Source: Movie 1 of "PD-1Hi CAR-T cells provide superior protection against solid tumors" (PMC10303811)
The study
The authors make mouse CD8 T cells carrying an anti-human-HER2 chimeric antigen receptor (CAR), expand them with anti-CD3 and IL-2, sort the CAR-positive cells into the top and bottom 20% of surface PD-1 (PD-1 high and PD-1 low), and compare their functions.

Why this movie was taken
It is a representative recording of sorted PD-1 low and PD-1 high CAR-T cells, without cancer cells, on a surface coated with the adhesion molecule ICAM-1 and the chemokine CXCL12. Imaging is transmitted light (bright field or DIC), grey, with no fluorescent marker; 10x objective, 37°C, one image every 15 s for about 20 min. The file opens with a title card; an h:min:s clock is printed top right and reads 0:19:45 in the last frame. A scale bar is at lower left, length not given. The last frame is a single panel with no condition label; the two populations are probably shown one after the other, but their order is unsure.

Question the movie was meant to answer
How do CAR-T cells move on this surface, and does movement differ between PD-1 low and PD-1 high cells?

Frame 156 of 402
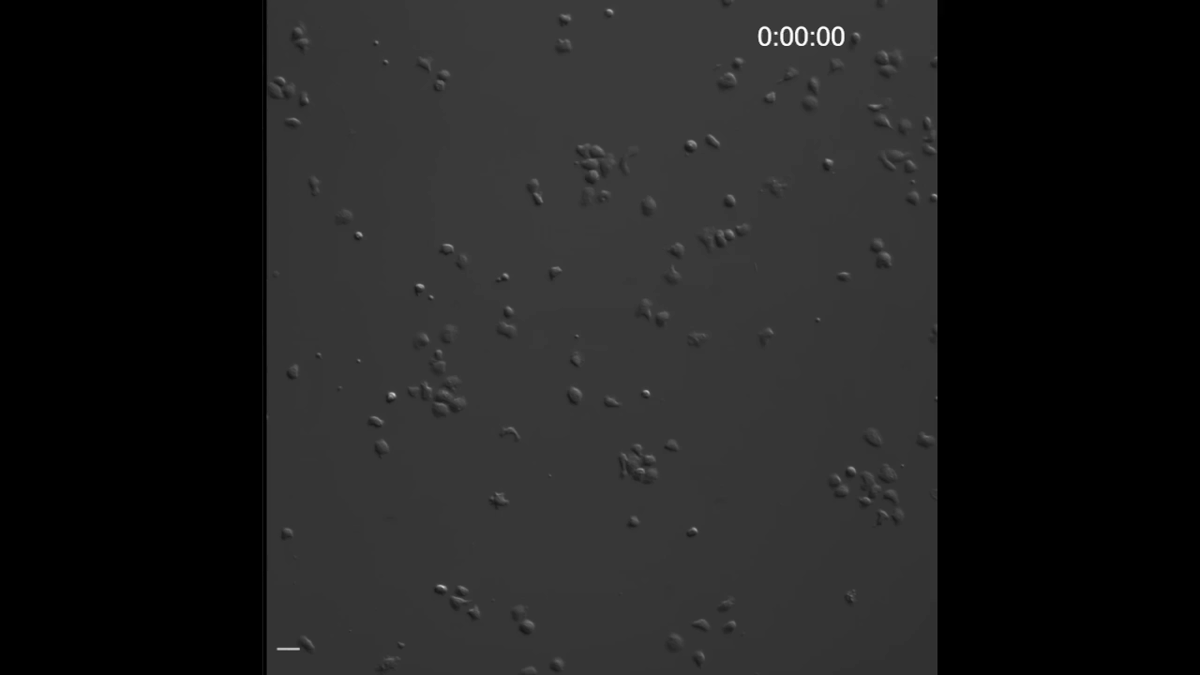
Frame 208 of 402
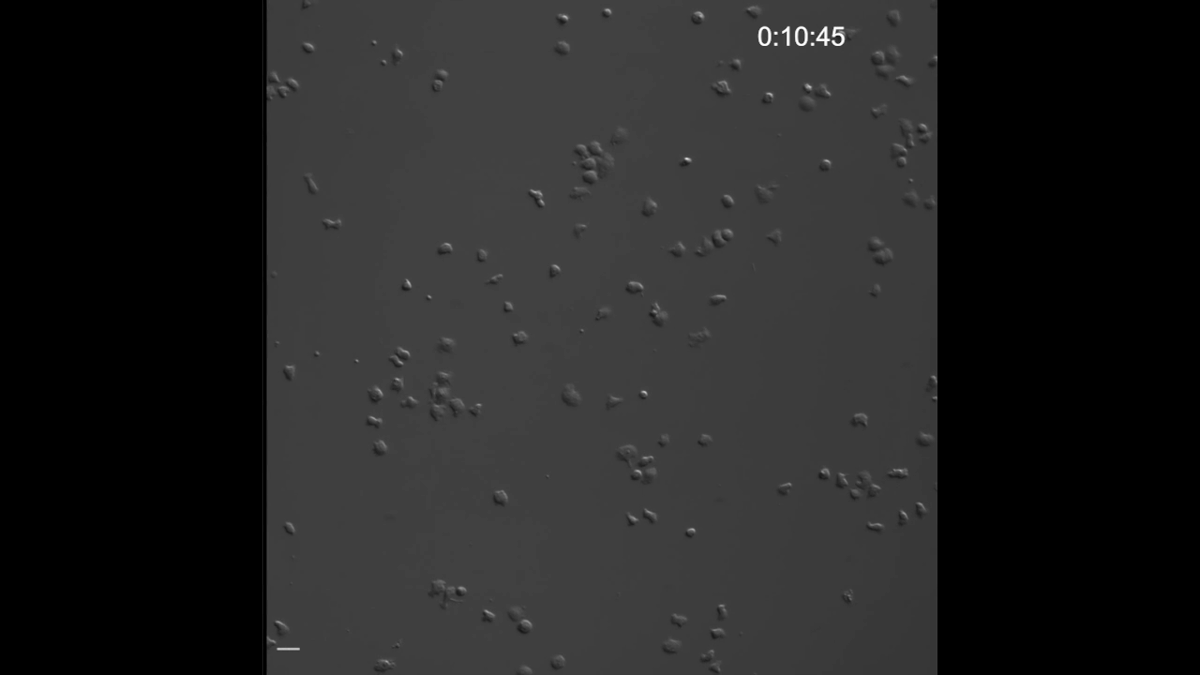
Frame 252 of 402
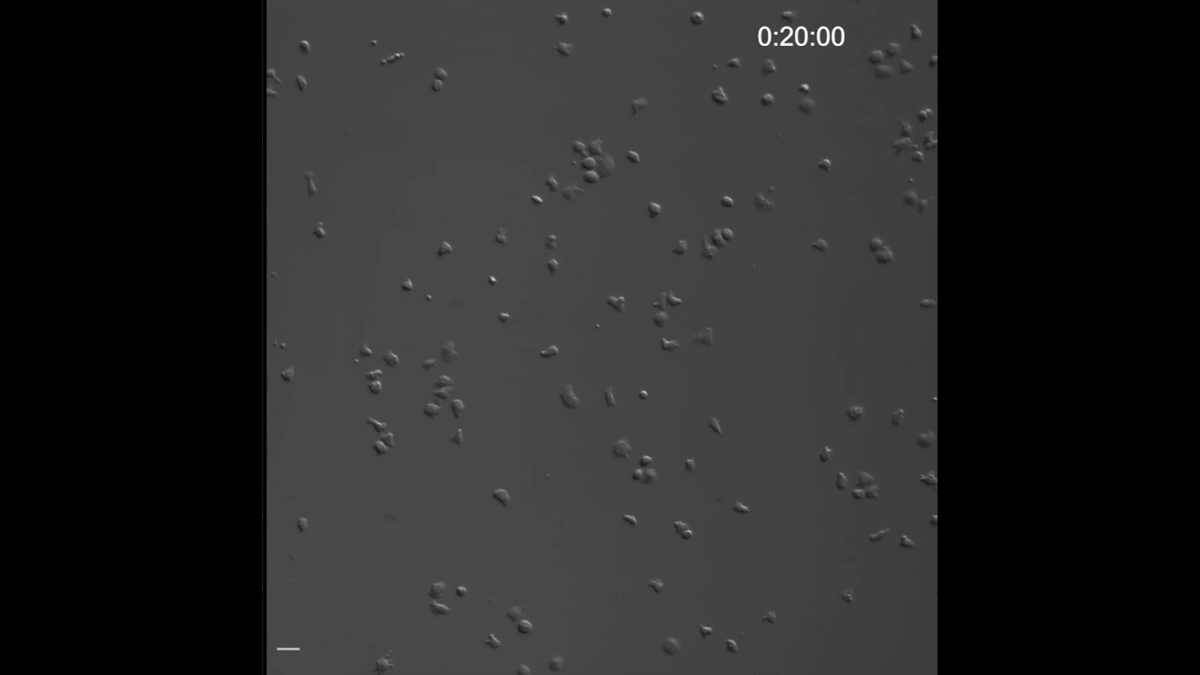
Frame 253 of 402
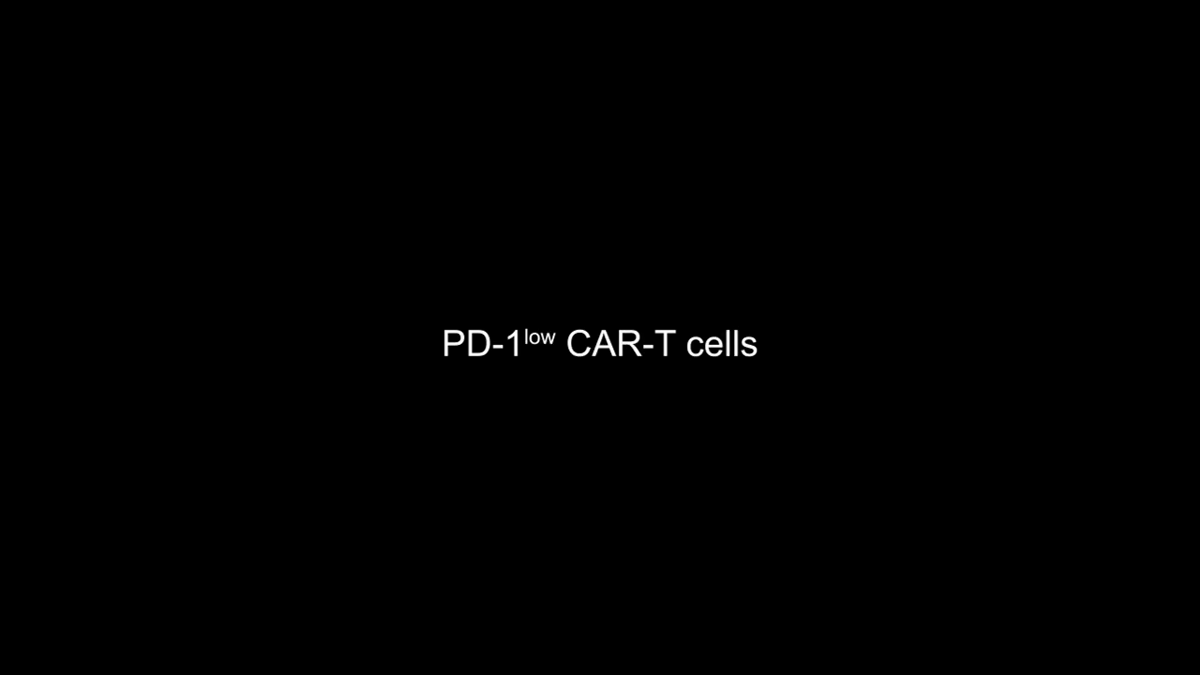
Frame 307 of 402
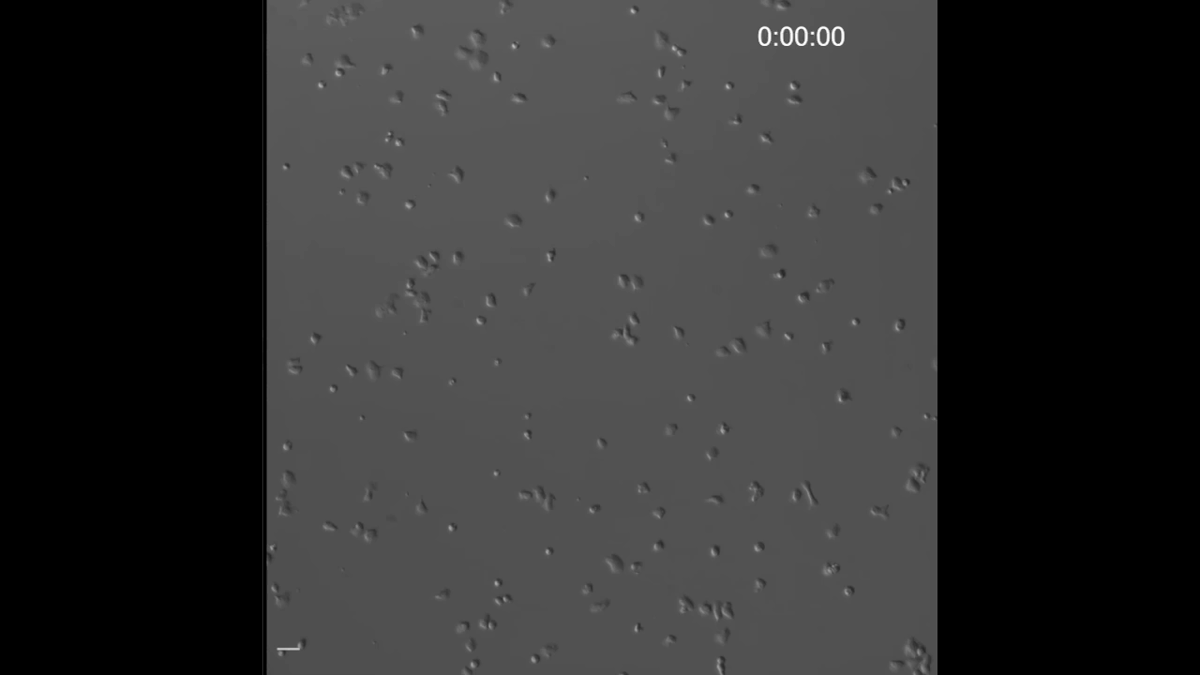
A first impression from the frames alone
Two different ways of staying put: active, spread cells (PD-1 high) versus small, quiet round cells (PD-1 low). Seen: many PD-1 high cells that do not travel are large and keep changing outline, from disc to star, bow-tie or compact. Several PD-1 low cells that stay are small and round with hardly any shape change, such as the one at the right margin of the close-up in frames 333-402. Inference: the first group could be over-adherent or have competing fronts (motor on, no net traction). The second group could be unengaged, unpolarised or unhealthy. A single non-motile category would hide opposite defects.

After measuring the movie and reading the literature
Stopped CAR-T cells: same behaviours, different sizes
In one field each of PD-1 high and PD-1 low CAR-T cells, normal-sized cells that stay put change shape about equally and both fields hold similar numbers of inert cells, but the inert ones are mostly normal-sized in PD-1 high and mostly small in PD-1 low.

What could not be tested comes first: there is no viability, integrin-activity or actin marker and only one field per condition, so nothing here shows why cells stop.

The first reader proposed two opposite ways of stopping: PD-1 high cells spread and restless, PD-1 low cells small and inert. Size and activity need separating.

Activity does not divide by PD-1 among normal-sized cells. I tracked isolated objects and asked how much the outline of a stationary cell changes in a minute. The median is 0.170 in 50 PD-1 high bodies and 0.176 in 36 PD-1 low bodies (p=0.50; difference within about 0.03 either way). Active stoppers are 19/50 and 12/36, quiet ones 15/50 and 9/36. Travelling cells score 0.26-0.28, so the measure sees shape change. The result held over five segmentation settings for larger cells; pooling all sizes favoured the reader at one setting only (21/52 against 10/60 active).

Size does differ among the inert. A tracking-free count that also admits touching cells found similar numbers of inert bodies of cell-like size over the whole clip, 13 in PD-1 high and 14 in PD-1 low. But 11 of the 14 are small in PD-1 low, against 1 of 13 in PD-1 high. This corrected my first reading, an excess of inert bodies in PD-1 low. Travelling cells barely differ in area once contrast is matched, so the shift belongs mainly to inert bodies.

The reader's impression probably comes from this size shift plus the larger share of stopped PD-1 high cells, about two thirds of windows against one third, in line with the slowdown in Fig. 3A.

The mechanisms are not supported. Surface LFA-1 is nearly equal and blocked LFA-1 release gives elongated, tail-anchored T cells (PMC2994845). The small bodies may be dead, or a less activated minority: CD25, CD69 and CD44 are lower in PD-1 low (Fig. 2C), although nearly all cells are Ki67+ (Fig. 4C). Movie 2 leans the reader's way but has a handful of cells, different dyes and tumour contacts.

The paper does not describe stopped cells; Methods ignore static cells and drop objects under 10 um and tracks under 20 um. That Fig. 3A describes only movers is a fair caution. Separating quiet round from shape-active non-travelling T cells is in print (PMC10513376). What is left is a size shift in one field each: a low-interest lead.

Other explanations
(1) PD-1 high stoppers over-adherent or with competing fronts (reader). For: some spread, multi-lobed stationary cells. Against: 12/36 PD-1 low stoppers are as active; surface LFA-1 nearly equal (Fig. 3B); blocked LFA-1 release gives elongated, tail-anchored cells (PMC2994845), and the stretched cells I noticed are mostly PD-1 low (impression, not counted). Active LFA-1 not measured. 10%.
(2) Small inert PD-1 low bodies are live, unengaged, less activated T cells. For: CD25, CD69 and CD44 are lower in PD-1 low (Fig. 2C); small smooth outlines. Against: nearly all PD-1 low cells are Ki67+ (Fig. 4C) and about 80% TIM3+ (Fig. 1E), though a small minority could hide in this. About 35% as identity.
(3) They are dead or shrunken cells. For: inert and round for many minutes. Against: no dye; debris-sized bodies equal in both fields, and PD-1 high has as many inert bodies in total, so PD-1 low is not simply the less healthy field. About 50% as identity.
(4) Focus or contrast artefact. Explains most of the mover size gap; the inert size shift survives contrast matching, but focus cannot be matched fully. About 15%.

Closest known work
PMC10513376 (passages opened), nearest: separates shape-active 'poking' from quiet 'round' CD8 T cells among long-contact behaviours and says tracking features cannot tell them apart. Same: two ways of staying put merged by tracking. Differs: on neural cells, no PD-1 sort. What is left as new: only the size shift of inert bodies between PD-1 low and PD-1 high, in one field each.
PMC2994845 (passages opened): blocked LFA-1 release on ICAM-1 gives slow, elongated T cells. Same surface ligand; different shape and cause, no PD-1.
PMC11089113 (searched passages and abstract): PD-1 knockout improves CTL motility in mice. Same: PD-1 and slow motility. Differs: in vivo; no shape classes in passages returned.
PMC6277866 (search abstract only): review of PD-1/CTLA-4 and motility.
The source paper itself (opened) reports the slowdown.

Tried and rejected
My first reading, that PD-1 low has an excess of inert bodies, was rejected by the tracking-free count (14 against 13 in total; only the small class differs). My earlier hand count (14 against 2) is replaced by the merge rule. Near-duplicate frames removed; zoom difference rejected. Window-level p-values rejected as pseudo-replicated. Excursion limits 4, 6 and 8 px: median 1-IoU did not differ at any (p 0.07-0.99). Five segmentation settings tried. Movie 2 rejected as proof (few cells, dye, target contact). The smallest bodies (12-60 px) scored higher 1-IoU in PD-1 high (0.205 against 0.179, p=0.05), treated as debris near the pixel limit.

